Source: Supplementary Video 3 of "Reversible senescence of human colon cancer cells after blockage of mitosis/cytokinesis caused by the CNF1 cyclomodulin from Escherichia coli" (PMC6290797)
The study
The authors treat cultured HCT-116 human colon cancer cells with purified CNF1, a bacterial protein toxin that activates Rho-family GTPases, and follow what happens to the cells during exposure and after the toxin is removed.

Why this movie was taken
It follows cells after toxin treatment. HCT-116 cells were treated with 5 nM CNF1, labelled live with a membrane-permeable DNA dye, and sorted by flow cytometry to collect polyploid cells (DNA content above 4 C). The sorted cells were then cultured in fresh medium without CNF1; this recording is from the first 7 days after treatment (exact starting day not stated). It is a single-panel phase-contrast time-lapse in grey, with no fluorescent marker shown. Images were taken every 10 min at 37 °C and 5% CO2; the printed clock is in h:min and runs from 00:00 to 46:00. Scale bar 50 µm.

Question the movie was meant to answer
What becomes of individual sorted polyploid cells, and of any cells that come from them, once the toxin is gone?

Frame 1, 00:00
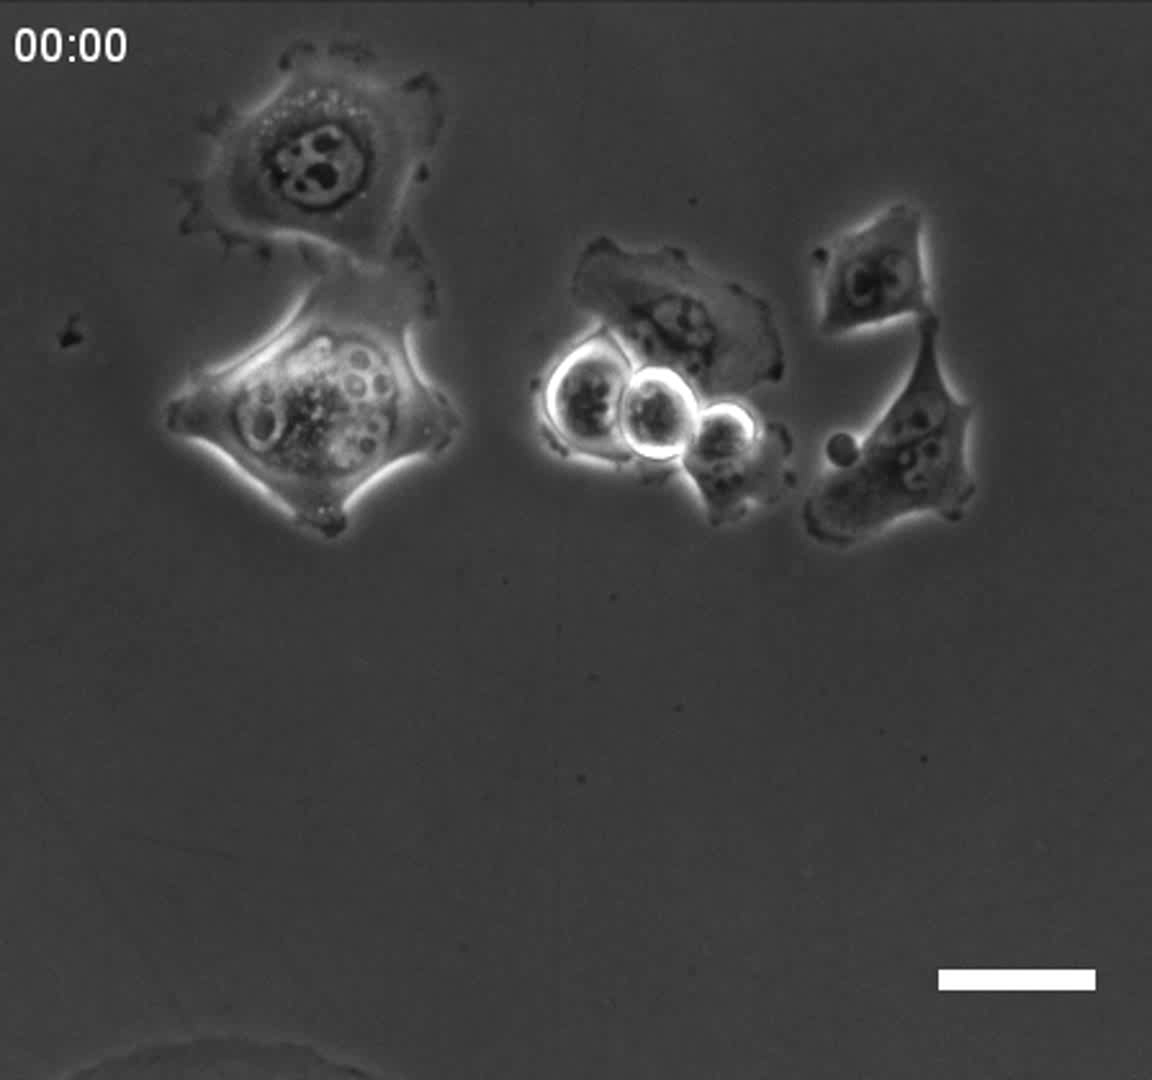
These are HCT-116 colon cancer cells, a near-diploid line that normally copies its DNA once, builds a bipolar spindle and splits in two by a RhoA-driven actomyosin ring. CNF1 is known to deamidate a glutamine in Rho, Rac and Cdc42 that is needed for GTP hydrolysis, so the GTPases stay active (PMC8621085). The cells then spread and can fail cytokinesis or re-replicate DNA without dividing, which makes them polyploid. Sorting kept cells above 4C, and the movie asks whether they arrest, die or divide again without toxin, and what any offspring are like.

At the start the population is mixed. One giant, about 90 µm across, is stretched between adhesive corners and holds several nuclei or nuclear lobes around a granular centre, each with its own nucleoli, consistent with failed divisions or faulty nuclear reassembly. Its neighbour is flat with ruffled edges and has a single nucleus about 30 µm wide with large nucleoli, which fits endoreplication, though phase contrast cannot measure ploidy. The other cells are smaller but not simply normal. Beyond the central cluster, a diamond-shaped cell carries two nuclei side by side, and the small isolated cell at the tip of its long process has a paired nuclear profile, so both probably failed cytokinesis too. Three rounded, phase-bright cells in the cluster could be in or just out of mitosis, or weakly attached; one frame cannot tell.

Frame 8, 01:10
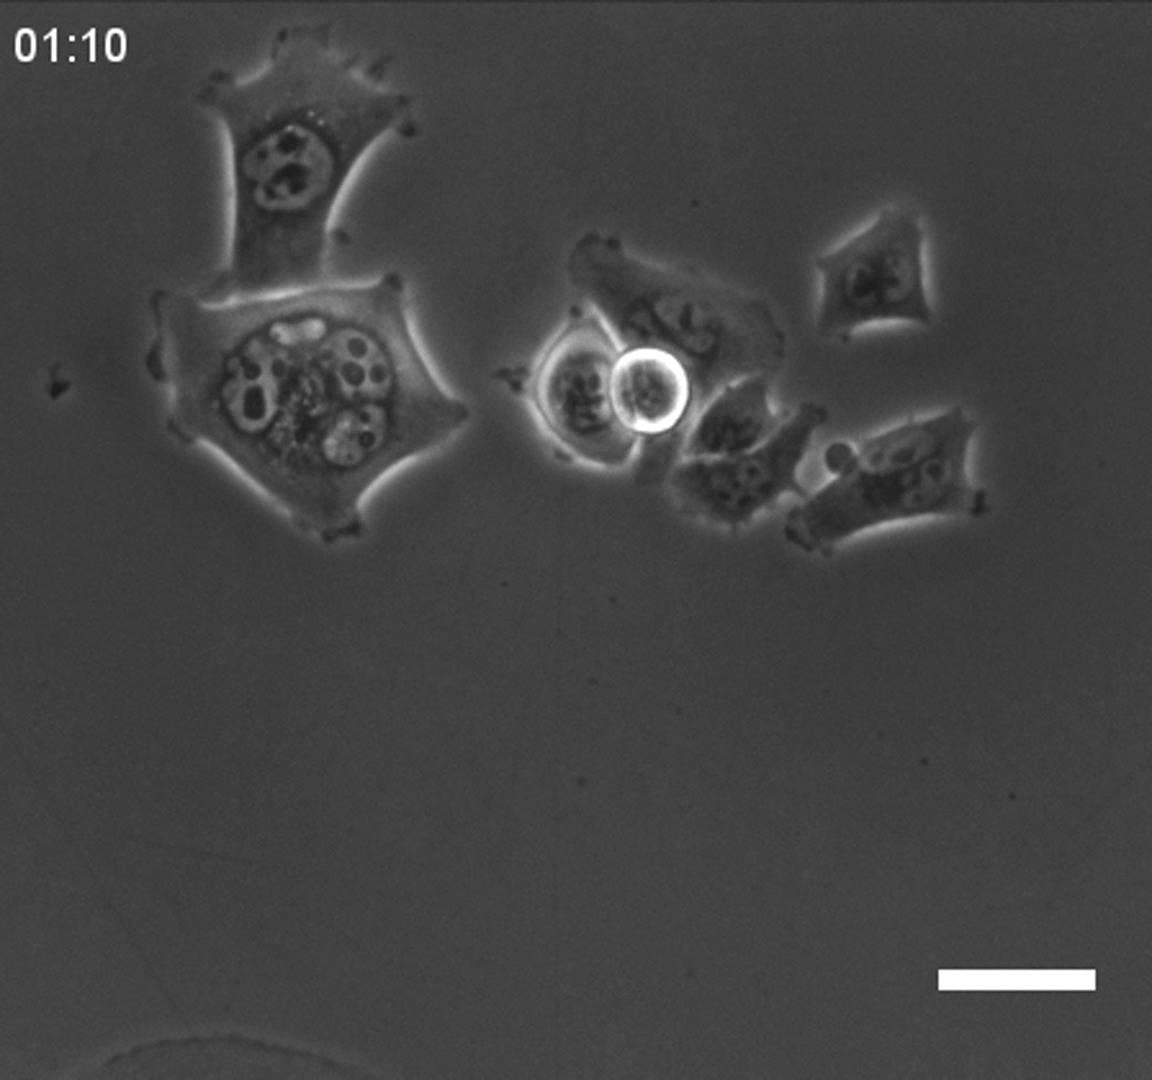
The polyploid cells remain motile and contractile, and none divides in this interval. The giant with several nuclei flattens somewhat and rearranges its corners, pulling one broad lamella into a narrow point and then spreading again; as it thins, at least three nuclear bodies with their own nucleoli stand out around the granular centre, supporting the multinucleate reading. Its large mononucleate neighbour draws in its flat skirt by 00:20, then extends a new lamella back to the giant, ending as a column with concave sides. Such concave edges usually mean actomyosin tension between adhesions, though this cannot show whether CNF1-activated Rho persists. Both keep intact interphase nuclei.

Among the smaller cells, the smallest rounded one respreads from about 00:40, with a visible nucleus, so it was either leaving mitosis or reattaching. The central one becomes a tighter sphere, possibly mitotic, but no chromosome plate is resolved. Farther along, the diamond-shaped cell retracts the long process that touched the small isolated cell, leaving only a fine thread by 00:40; as it flattens, its two nuclei lie clearly side by side in one outline, the mark of a binucleate cell.

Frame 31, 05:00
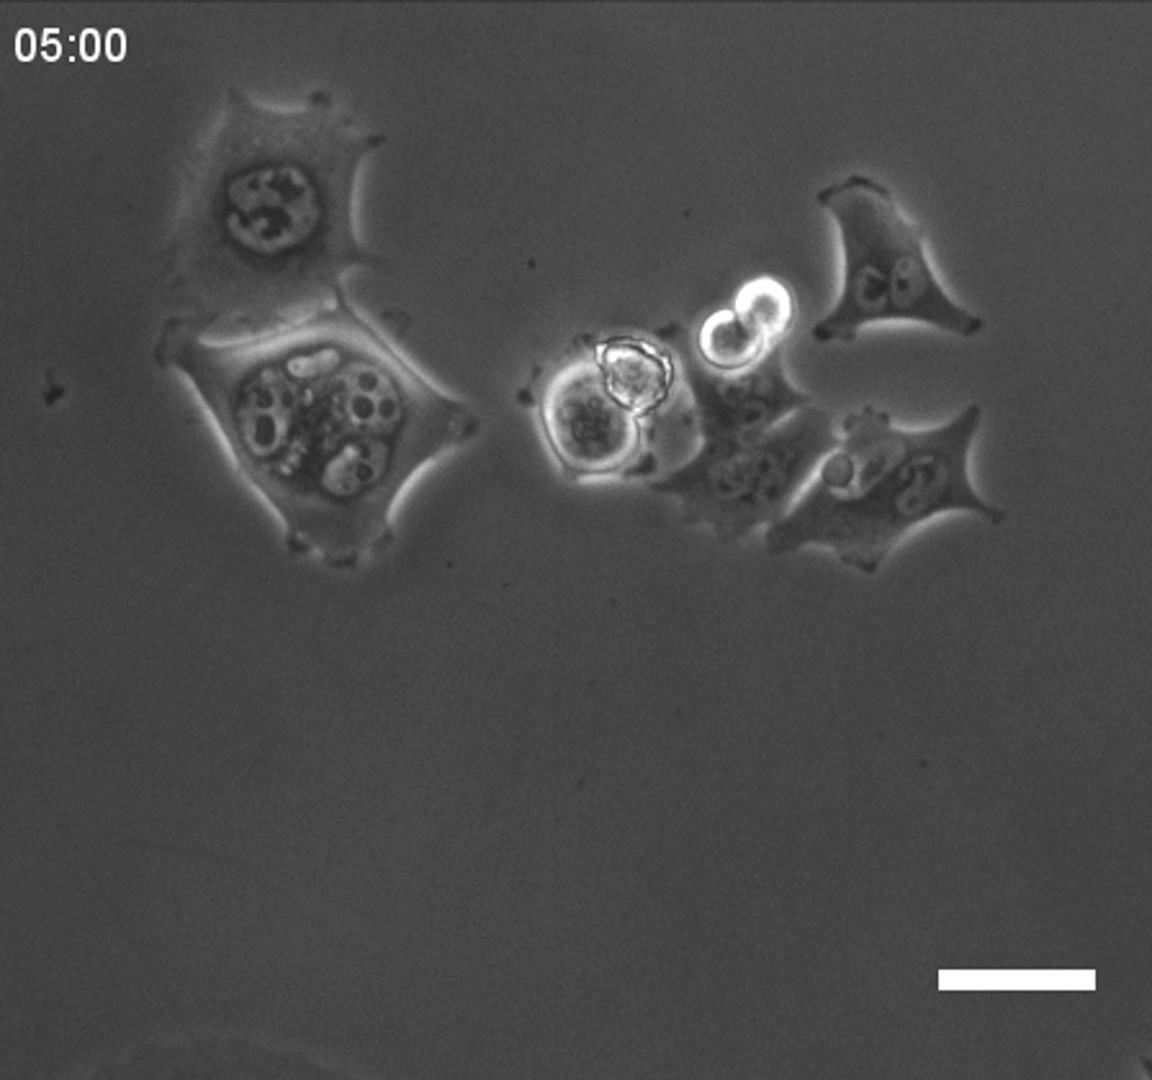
One of the smaller, flat cells in the central cluster divides while both giants stay in interphase. The cell begins retracting by 03:00, leaving a trailing tail, and is a smooth sphere by 03:40, as expected when mitotic entry dismantles adhesions and stiffens the cortex. Its surface turns irregular by 04:20, perhaps cortical blebbing around anaphase, and from about 04:40 to 05:00 two similar-sized round cells sit joined. It can therefore furrow into two, but abscission and chromosome segregation are not resolved, and its ploidy is unknown.

The sphere I called possibly mitotic instead enlarges into a dome without a furrow, which weakens that reading. By 05:00 a crumpled, refractile body occupies its place beside the persisting rounded neighbour, so it has probably died, though violent blebbing is possible.

The multinucleate giant keeps its separate nuclei, and its mononucleate neighbour spreads wider. The isolated small cell keeps its paired nuclear profiles, consistent with earlier failed cytokinesis or a lobed nucleus.

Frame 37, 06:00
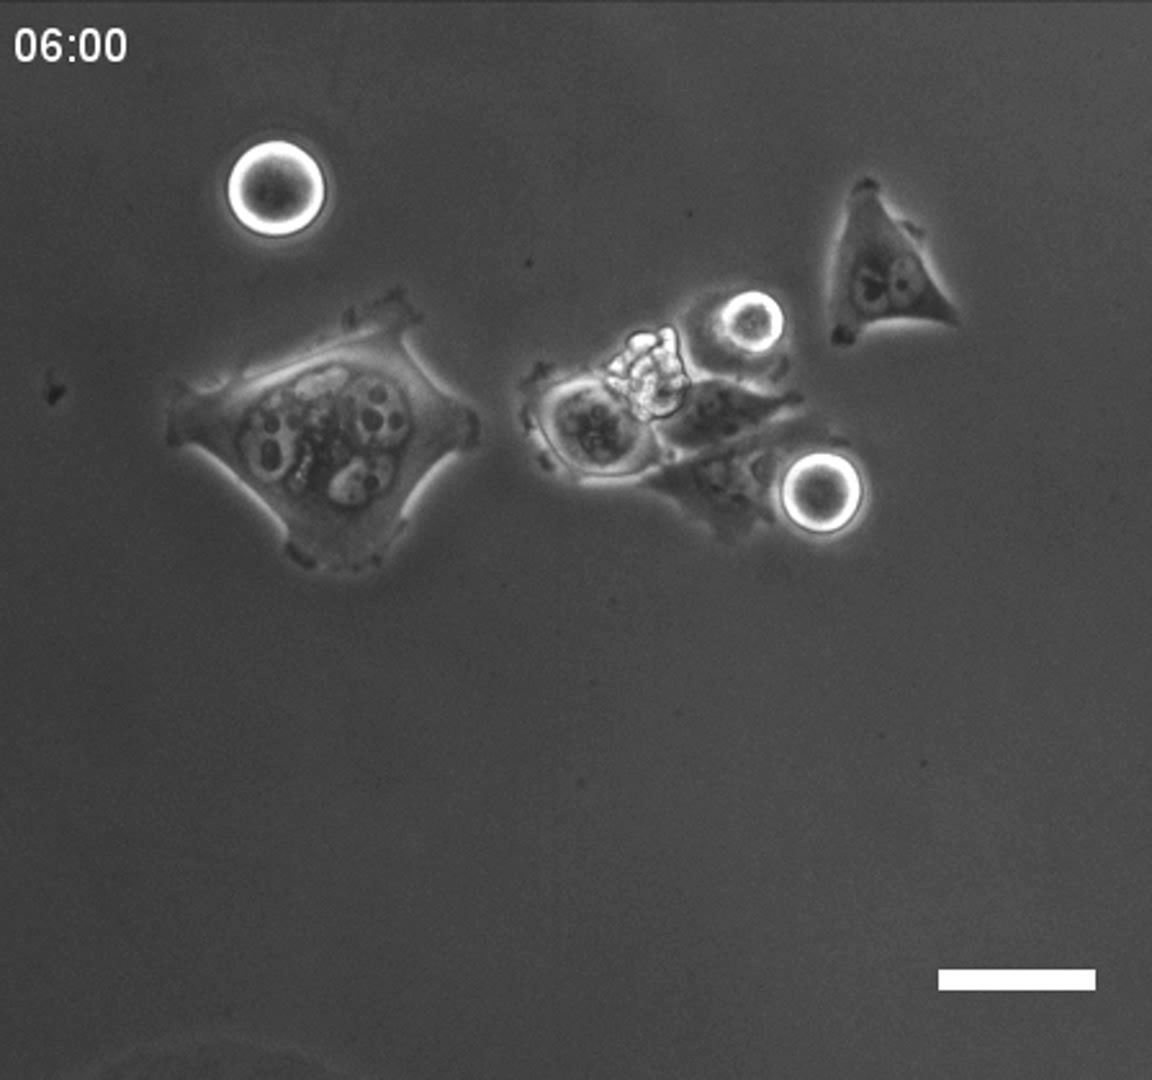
The large mononucleate cell now appears to enter mitosis, the first of the two giants to do so. It draws in its lamella and loses contact with its neighbour by 05:30, with nucleoli still visible, then rounds within about 20 min and is a smooth sphere roughly 30 µm across by 05:50. Such fast, bleb-free rounding fits Cdk1-driven adhesion disassembly and RhoA-dependent cortical tension. Chromosomes are hidden, so simple detachment is not excluded. If it is mitotic, toxin-induced polyploidy has not permanently arrested this cell.

The binucleate, diamond-shaped cell at the far side of the cluster does the same between 05:40 and 06:00. Both nuclei are still visible at 05:40, and the whole cell then becomes one sphere of about 25 µm, as expected if two nuclei sharing one cytoplasm enter mitosis together. Of the earlier division pair, one daughter flattens from 05:20 onward while its sister stays round, so they re-adhere at different rates.

The crumpled cell breaks into refractile lobes, strengthening the death reading, probably apoptosis. The multinucleate giant stays in interphase and extends a ruffling corner on the side its neighbour vacated.

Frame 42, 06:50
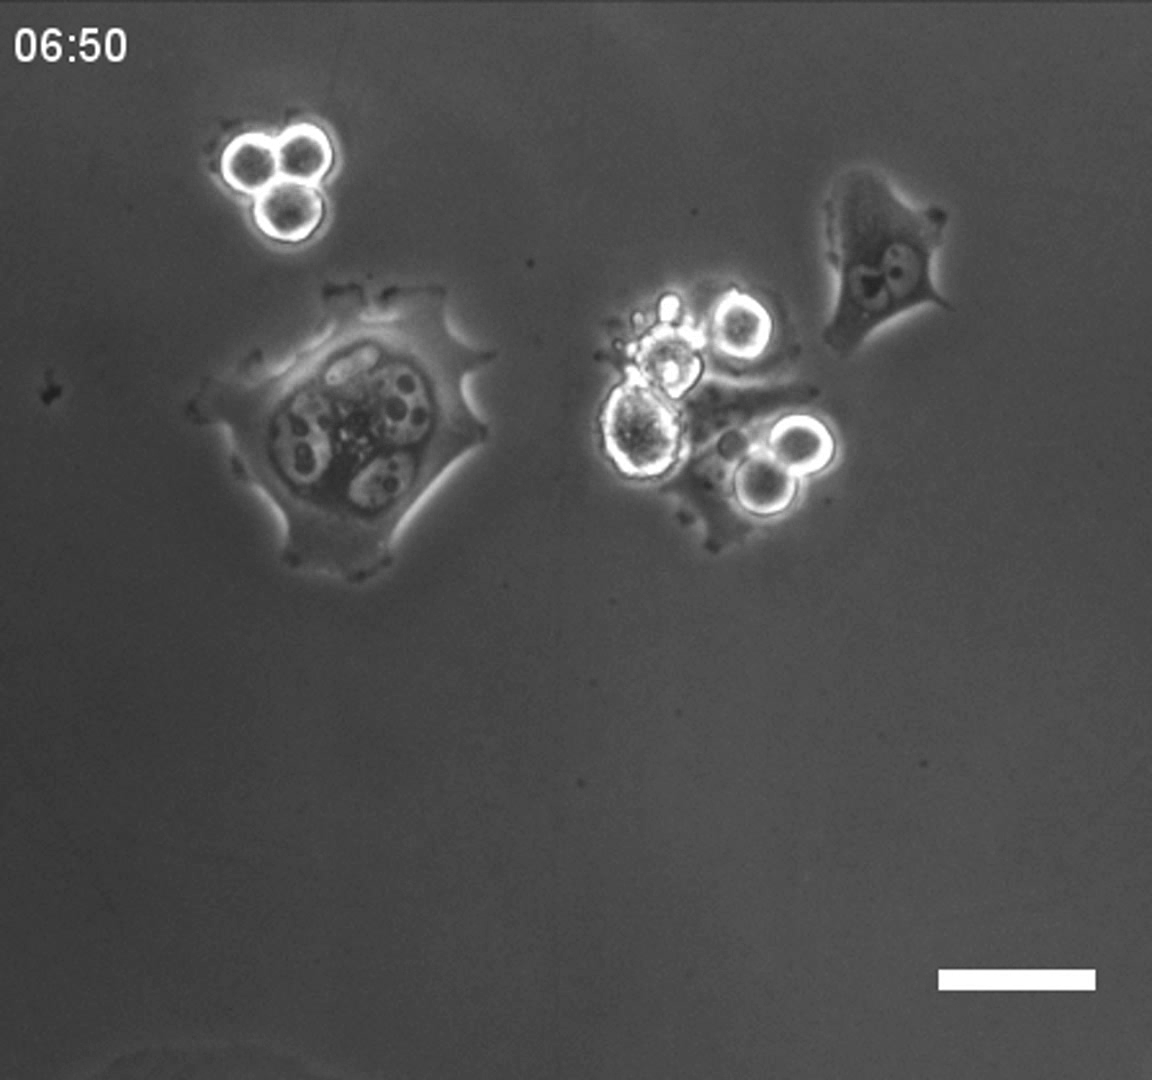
The large mononucleate cell divides into three, settling the earlier doubt: its rounding was mitosis, not detachment. It stays a smooth sphere until 06:20, then by 06:30 is three irregular-edged lobes, which round up by 06:40 into touching cells about 18–22 µm wide, one slightly larger. Such a split probably reflects a tripolar spindle built on extra centrosomes, with RhoA-driven furrows forming between three chromosome masses. Multipolar divisions usually give reduced, unequal, aneuploid chromosome sets, but DNA content, abscission and survival are not visible here.

The binucleate, diamond-shaped cell furrows at 06:20 into two similar daughters. A single furrow suggests that its two chromosome sets merged on one bipolar spindle, with any extra centrosomes clustered. In other cells, bipolar divisions of binucleate cells can yield near-tetraploid daughters with one nucleus each (PMC5355243). Both divisions show that the cytokinesis machinery can ingress after toxin removal.

In the cluster, the granular, rounded cell loses its skirt between 06:40 and 06:50 and becomes a rough-edged, refractile oval, perhaps starting to die; mitotic rounding is possible. Its dead-looking neighbour keeps blebbing. The multinucleate giant remains in interphase, with four nuclear profiles now clear.

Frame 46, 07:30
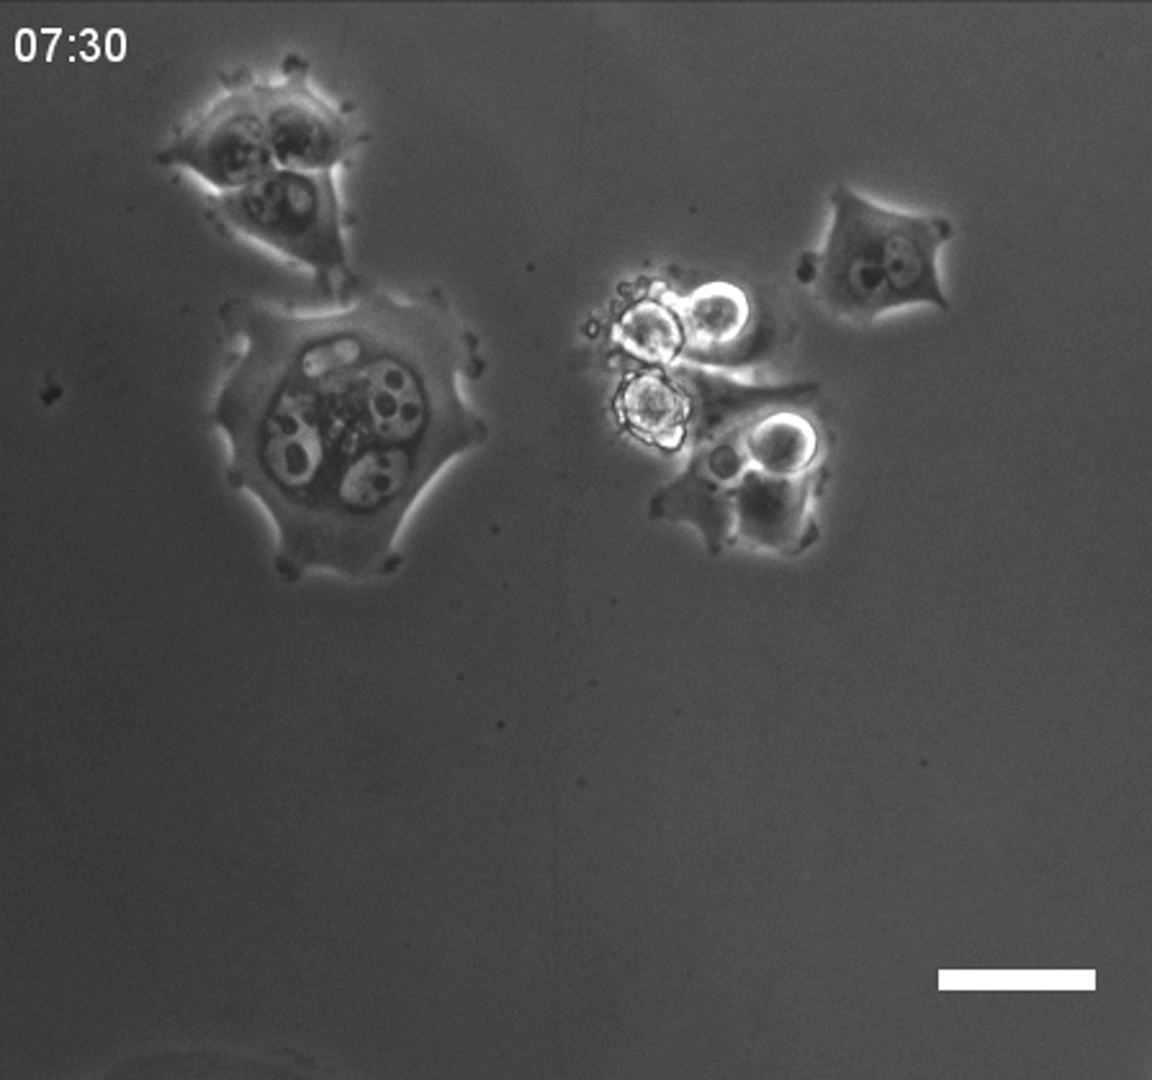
The three offspring of the tripolar division leave mitosis together and rebuild interphase architecture. They start to flatten at 07:00, put out thin skirts by 07:10, and by 07:30 are spread, with grainy nuclear regions and distinct borders between them. This fits falling Cdk1 activity, which lets adhesions and nuclear envelopes re-form, and it supports three-way cytoplasmic partitioning, though fine bridges could persist. The daughter nearest the multinucleate giant appears to hold a lobed nucleus or two nuclear profiles, as uneven chromosome segregation could produce, but this is tentative. It also extends a process that reaches the giant, which had itself sent a narrow protrusion toward the trio at 07:20.

The granular cell in the cluster shrinks and becomes covered in blebs from 07:10, so my suspicion of death, probably apoptosis, now outweighs mitotic rounding. One daughter of the diamond-shaped cell spreads while its sister stays round, repeating the asynchronous re-adhesion of the earlier pair. The giant keeps its four nuclear profiles and stays in interphase.

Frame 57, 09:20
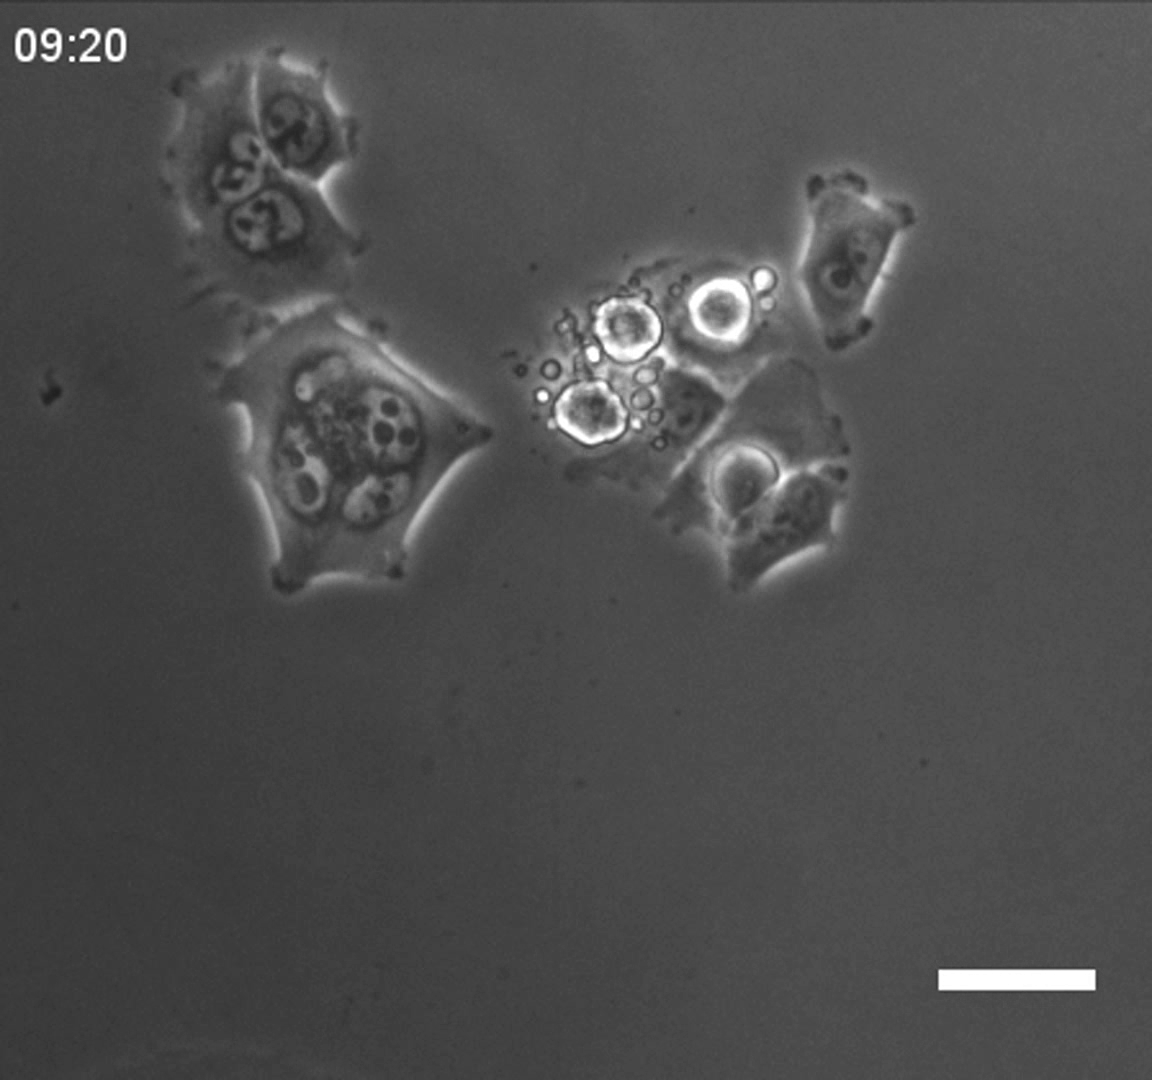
The tripolar division's offspring continue into interphase with unequal nuclei. As they flatten, nucleoli sharpen, showing that nuclear reassembly has restarted. I would now revise the earlier note: the daughter nearest the giant holds one large, deeply cleft nucleus, whereas the outer-side daughter has the split profile, a small round body beside a larger one, as missegregated chromosomes could produce. The boundary between these two is distinct until 08:50 and can no longer be traced by 09:10, while their nuclei come to lie against each other. Thinning could hide it, but so quick a loss, about two and a half hours after cleavage, favours furrow regression into a binucleate cell.

In the cluster, the granular cell swells briefly around 07:50, then shrinks while shedding vesicles. With its earlier-dying neighbour it is now a compact refractile body among fragments, strengthening the apoptosis reading. The still-round daughter of the 05:00 division extrudes bright beads from about 07:50 and may be failing too, although its sister stays spread beneath it. The diamond-shaped cell's round daughter instead loses brightness and flattens into a dome, consistent with late re-adhesion.

The multinucleate giant stays in interphase with four nuclear profiles, drawing its lamella into a point facing the cluster.

